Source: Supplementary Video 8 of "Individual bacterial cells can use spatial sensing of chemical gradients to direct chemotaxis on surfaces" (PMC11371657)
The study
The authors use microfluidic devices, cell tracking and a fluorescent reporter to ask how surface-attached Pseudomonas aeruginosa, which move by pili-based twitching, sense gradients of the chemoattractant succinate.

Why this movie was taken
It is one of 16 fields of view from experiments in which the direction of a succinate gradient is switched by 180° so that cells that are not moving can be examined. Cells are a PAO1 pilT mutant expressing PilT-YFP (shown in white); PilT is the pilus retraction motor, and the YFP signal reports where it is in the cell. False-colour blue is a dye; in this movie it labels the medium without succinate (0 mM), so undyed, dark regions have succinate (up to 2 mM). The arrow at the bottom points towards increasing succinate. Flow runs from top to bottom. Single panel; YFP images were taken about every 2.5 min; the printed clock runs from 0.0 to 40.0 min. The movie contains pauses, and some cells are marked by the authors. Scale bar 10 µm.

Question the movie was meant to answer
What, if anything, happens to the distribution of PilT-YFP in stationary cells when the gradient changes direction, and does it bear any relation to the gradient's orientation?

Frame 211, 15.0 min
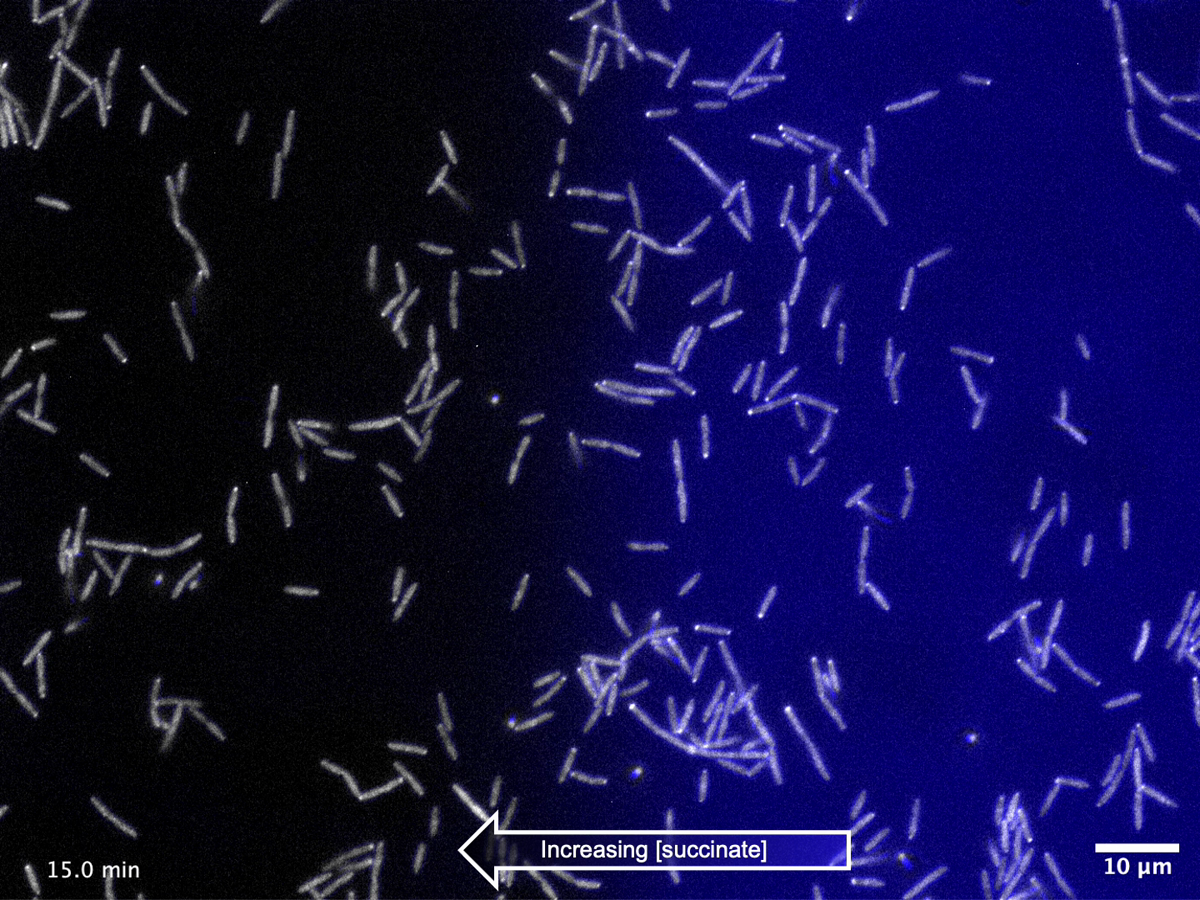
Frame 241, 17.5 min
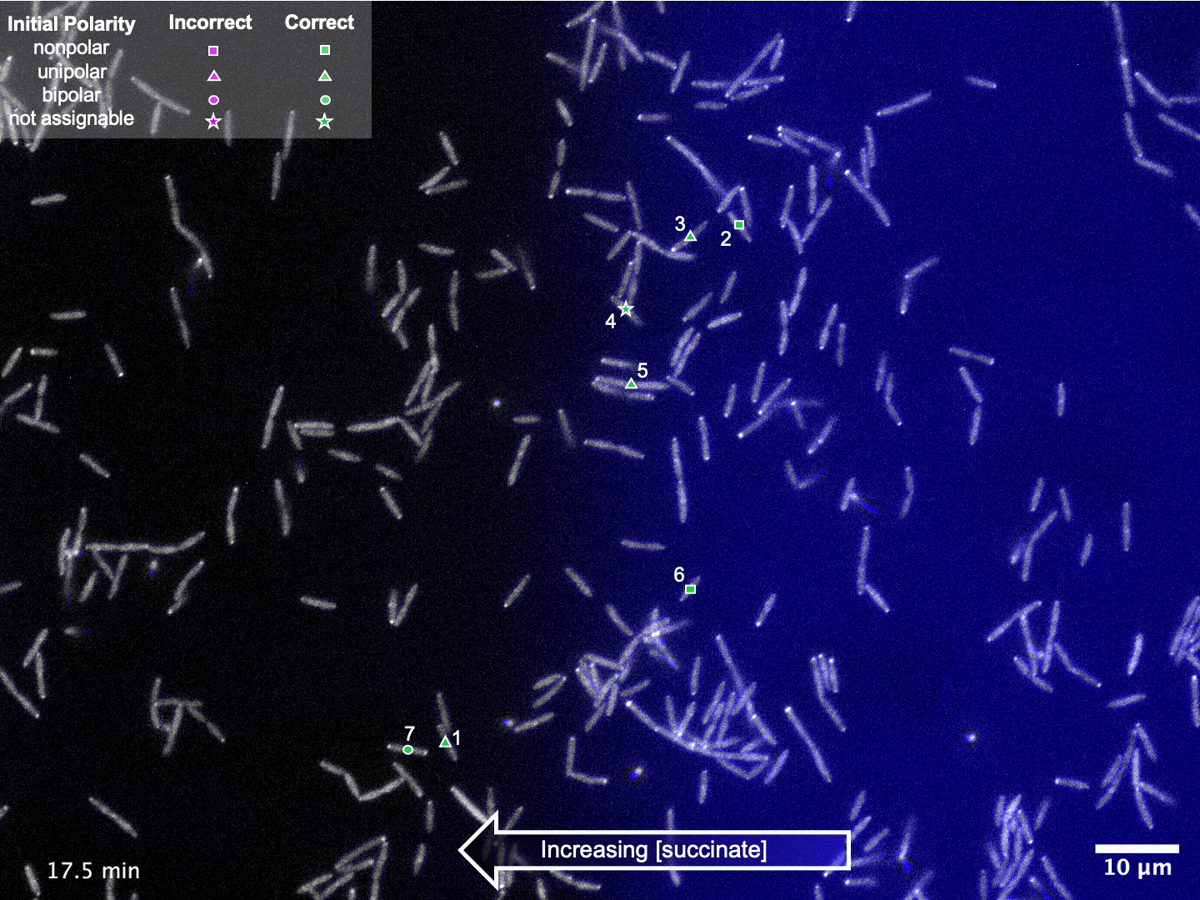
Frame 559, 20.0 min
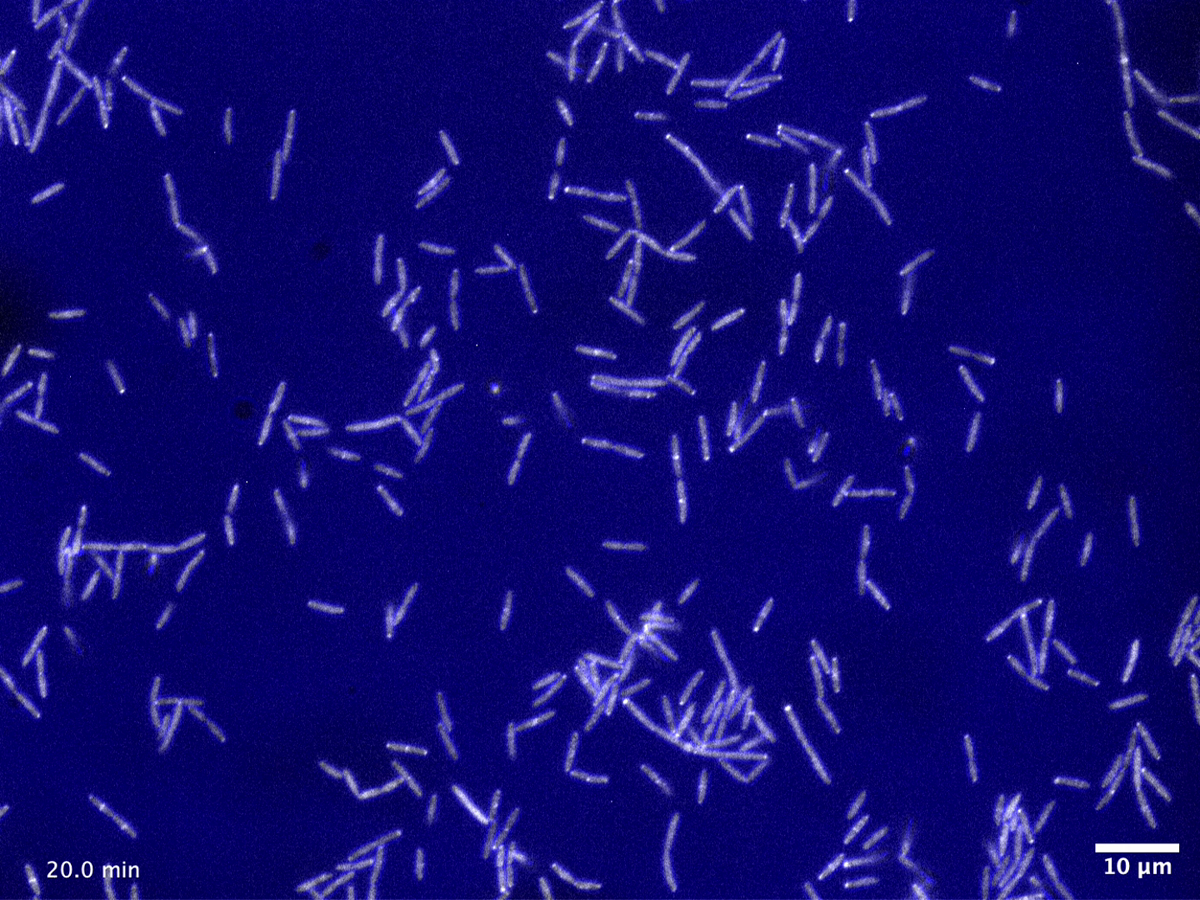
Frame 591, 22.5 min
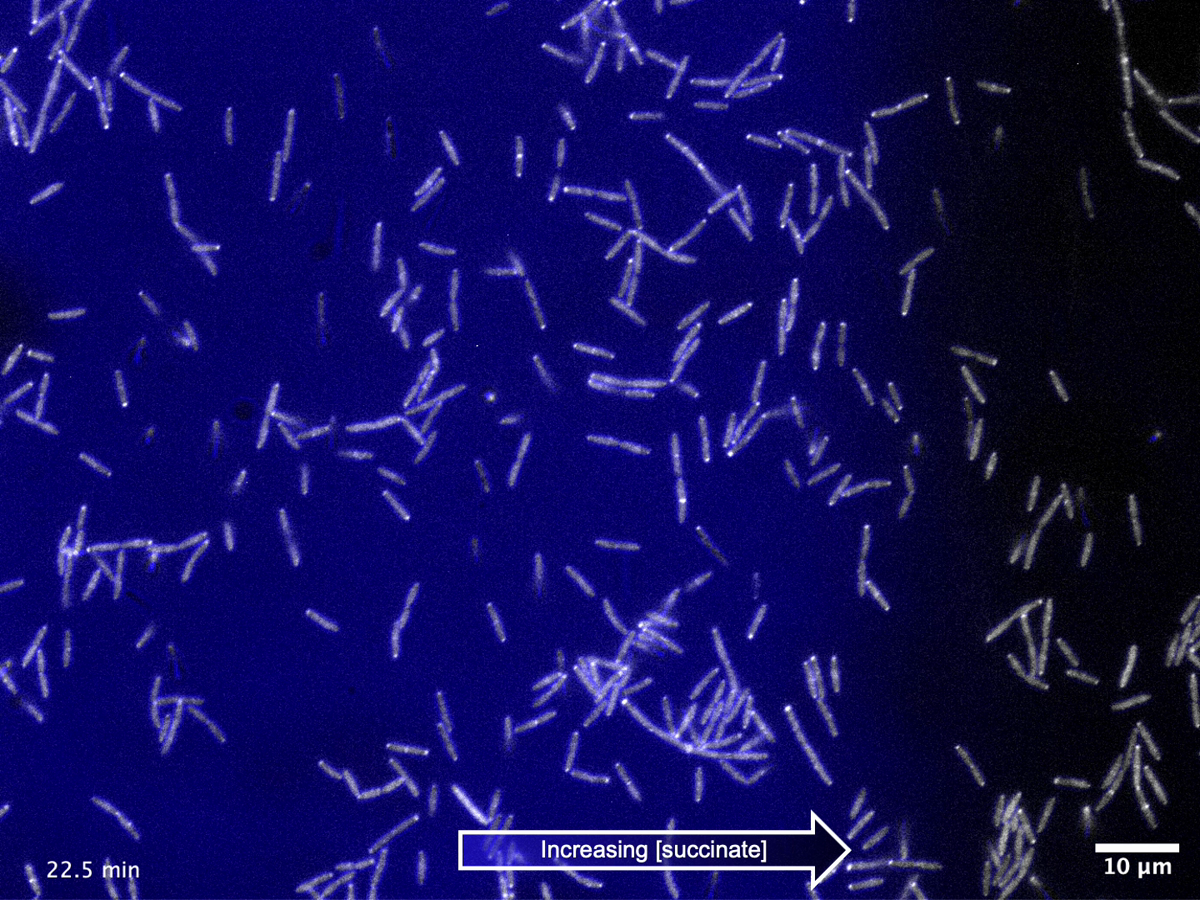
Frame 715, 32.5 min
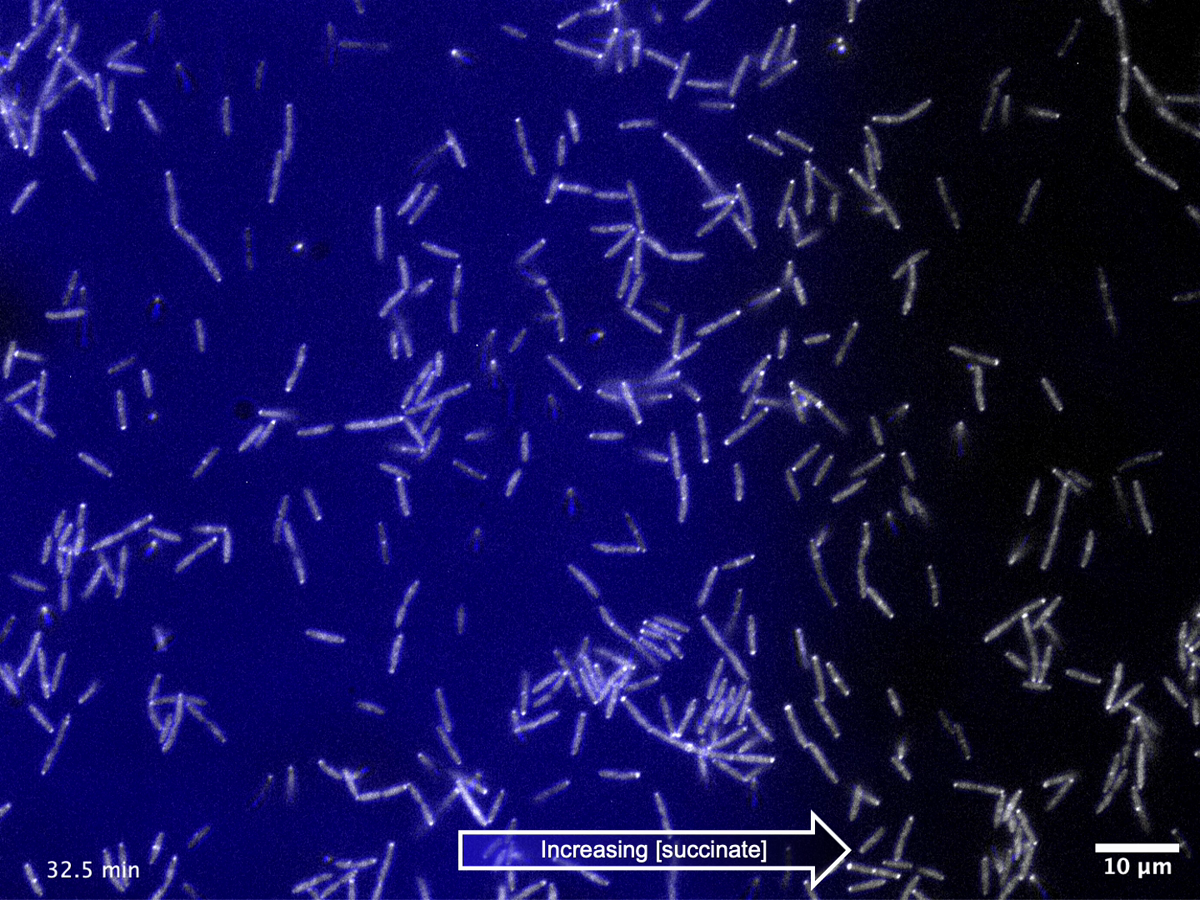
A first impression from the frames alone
A marked cell turns its PilT towards the new gradient although it seems to lie far from the new boundary. The new dye edge does not form where the old one was. It settles about 30 µm farther towards the formerly poor side. By eye against the scale bar, the two marked cells on the formerly rich side end up roughly 45-50 µm from the new midline, in medium that looks uniformly dyed. The bipolar rod there still tips to about 2:1 towards the new succinate side by 27.5-30 min and slides that way. If it is comparing its two poles, it is reading a very shallow difference or trace of succinate. It could instead be responding to the fall in succinate, or showing chance turnover that was selected because it looked correct. This weakens the notes' claim that pole comparison is the favoured reading for this cell.

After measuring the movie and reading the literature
A marked cell turns far from the gradient
One bacterium the authors scored as turning towards new food sat about 45 µm from the mixing zone, where the dye shows no measurable slope, and pooled marked cells suggest that turns become less reliable that far out, though the cause is untested.

Two tests that would decide this cannot be run from the movies: a measured succinate profile at the cell, and a uniform fall in succinate with no gradient after it. What follows is narrower.

When the succinate direction reverses in Video 8, the new mixing zone enters from the right and settles 22-24 µm to the right of the old midline, less than the reader's 30 µm. Marked bipolar cell 7 ends about 45 µm away and marked cell 1 about 41 µm, as the reader said. The flat-fielded dye slope around them is zero within error; the same measurement finds slopes nearer the boundary. Cell 7 still shifts its PilT from 0.98 right:left at 20 min to 1.8 at 27.5 min, as it begins sliding right. Its right pole had also led at 12.5 min, before the switch, so chance is not excluded. Cell 1 is a poor example.

Does correctness fall with distance? Among 68 author-marked events in six of 16 movies, 50 of 52 are correct within 40 µm and 11 of 16 at 40 µm or more (p=0.006, post hoc cut). Incorrect events lie farther out when permuted within movies (p=0.002). Five of the seven incorrect events come from Video 9, without which the contrast is p=0.064. On the poor side at 34-55 µm, 9 of 10 are correct, but 7 of 8 without these two cells and 2 of 3 without Video 10 as well. Distance from the old midline separates correct from incorrect just as well (p=0.0005), so the new gradient is not shown to be the cue.

If succinate follows the dye, the slope at cell 7 is about 1e-5 mM/µm, under the 0.0006 mM/µm floor used in the authors' trajectory analyses. If it spreads 1.5-fold wider, an assumption against the Methods' "similar" coefficients, it would be about 0.001 mM/µm. The dye cannot tell. A fall alone carries no direction; carry-over from the old gradient could.

So the observation stands with corrected numbers. The interpretation is half right: this cell is weak evidence for pole comparison, and the pooled marked events neither overturn nor prove it at such distances. The paper marks the event and reports more, and more correct, turns after a fall; Figs 3-5 and Extended Data Figs 1, 8 and 9 show no analysis of stationary cells by distance, nor do the review passages opened. My blind scoring of unmarked cells had too few cells and no working positive control on the poor side.

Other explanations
1. Chance turnover that happened to be correct, for this cell: about 30%. FOR: its pole ratio wandered 0.83-1.35 before the switch, right pole ahead at 12.5 min; 5/9 correct at ≥50 µm; the paper accepts basal incorrect turns. AGAINST: 9/10 correct on the poor side at 34-55 µm, but that falls to 7/8 without cells 7 and 1.
2. Carry-over from the old gradient, or the front passing: about 20%. The pole that had more succinate feels the larger fall, so the other gains, without reading the new gradient. FOR: cell 7 was 23 µm from the old midline; five Video 10 and two Video 8 correct far cells were 18-31 µm from it; old distance separates correct from incorrect at least as well as new distance (p=0.0005). AGAINST: old and new distance are confounded; some correct far cells were far from both (Video 2, 44-73 µm from the old midline; Video 9, 49 µm); mechanism wholly untested.
3. Push by neighbours or flow: about 5%. FOR: a neighbour arrives at 25-27.5 min and the cell also goes downstream. AGAINST: the right pole was slightly ahead (1.2) at 22.5-25 min, before displacement; but 1.2 lies within its pre-switch range, so this is weak.
4. Fall in succinate alone: can explain timing, not direction; compatible with 1 and with the best reading.
5. Scoring bias: the Reporting Summary says authors were blind to each other's classification; it mentions no blinding to gradient direction. Not testable here.
6. Display saturation hiding a dye slope: not supported; dye plateaus near 100 of 255 and nearer slopes are resolved.

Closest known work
PMC11371657 (source, opened): nearest. Same cells and events, spatial sensing, stronger response at low concentration. Left as new: only the measured distance and dye slope of these cells, and the count of correct and incorrect marked events by distance in six of its 16 movies.
PMC12632253 (2025 review, passages opened): restates the result as sensing of steep gradients; no distance or slope limit in the passages read.
PMC9734745 (twitching towards antibiotics) and PMC10519157 (PilG/PilH mechanotaxis): seen only in search results, not opened.

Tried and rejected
Automated pole scoring of unmarked stationary cells: only 28 gradient-aligned cells in six movies passed. Far poor-side cells showed no shift towards the gradient (5 cells at 55-100 µm, mean change -0.03; 2 cells at 35-55 µm). Only 1 cell fell in each poor-side bin from 35 to 8 µm, so it had no positive control there and its null does not count; far rich-side bins were also null. Background-and-body-subtracted pole ratios for cell 7 were unstable, including values of opposite direction, because body signal is close to pole signal; raw pole ratios were used. Local slopes without flat-fielding were biased by illumination and replaced by a check. Dye width after the switch in Video 10 is unreliable because its display clips at zero. My earlier statement that Video 10 far correct cells lay about 40 µm from the old boundary is withdrawn: from the last pre-switch boundary they lie 20-31 µm away. Diffusion constants could not be verified by search.

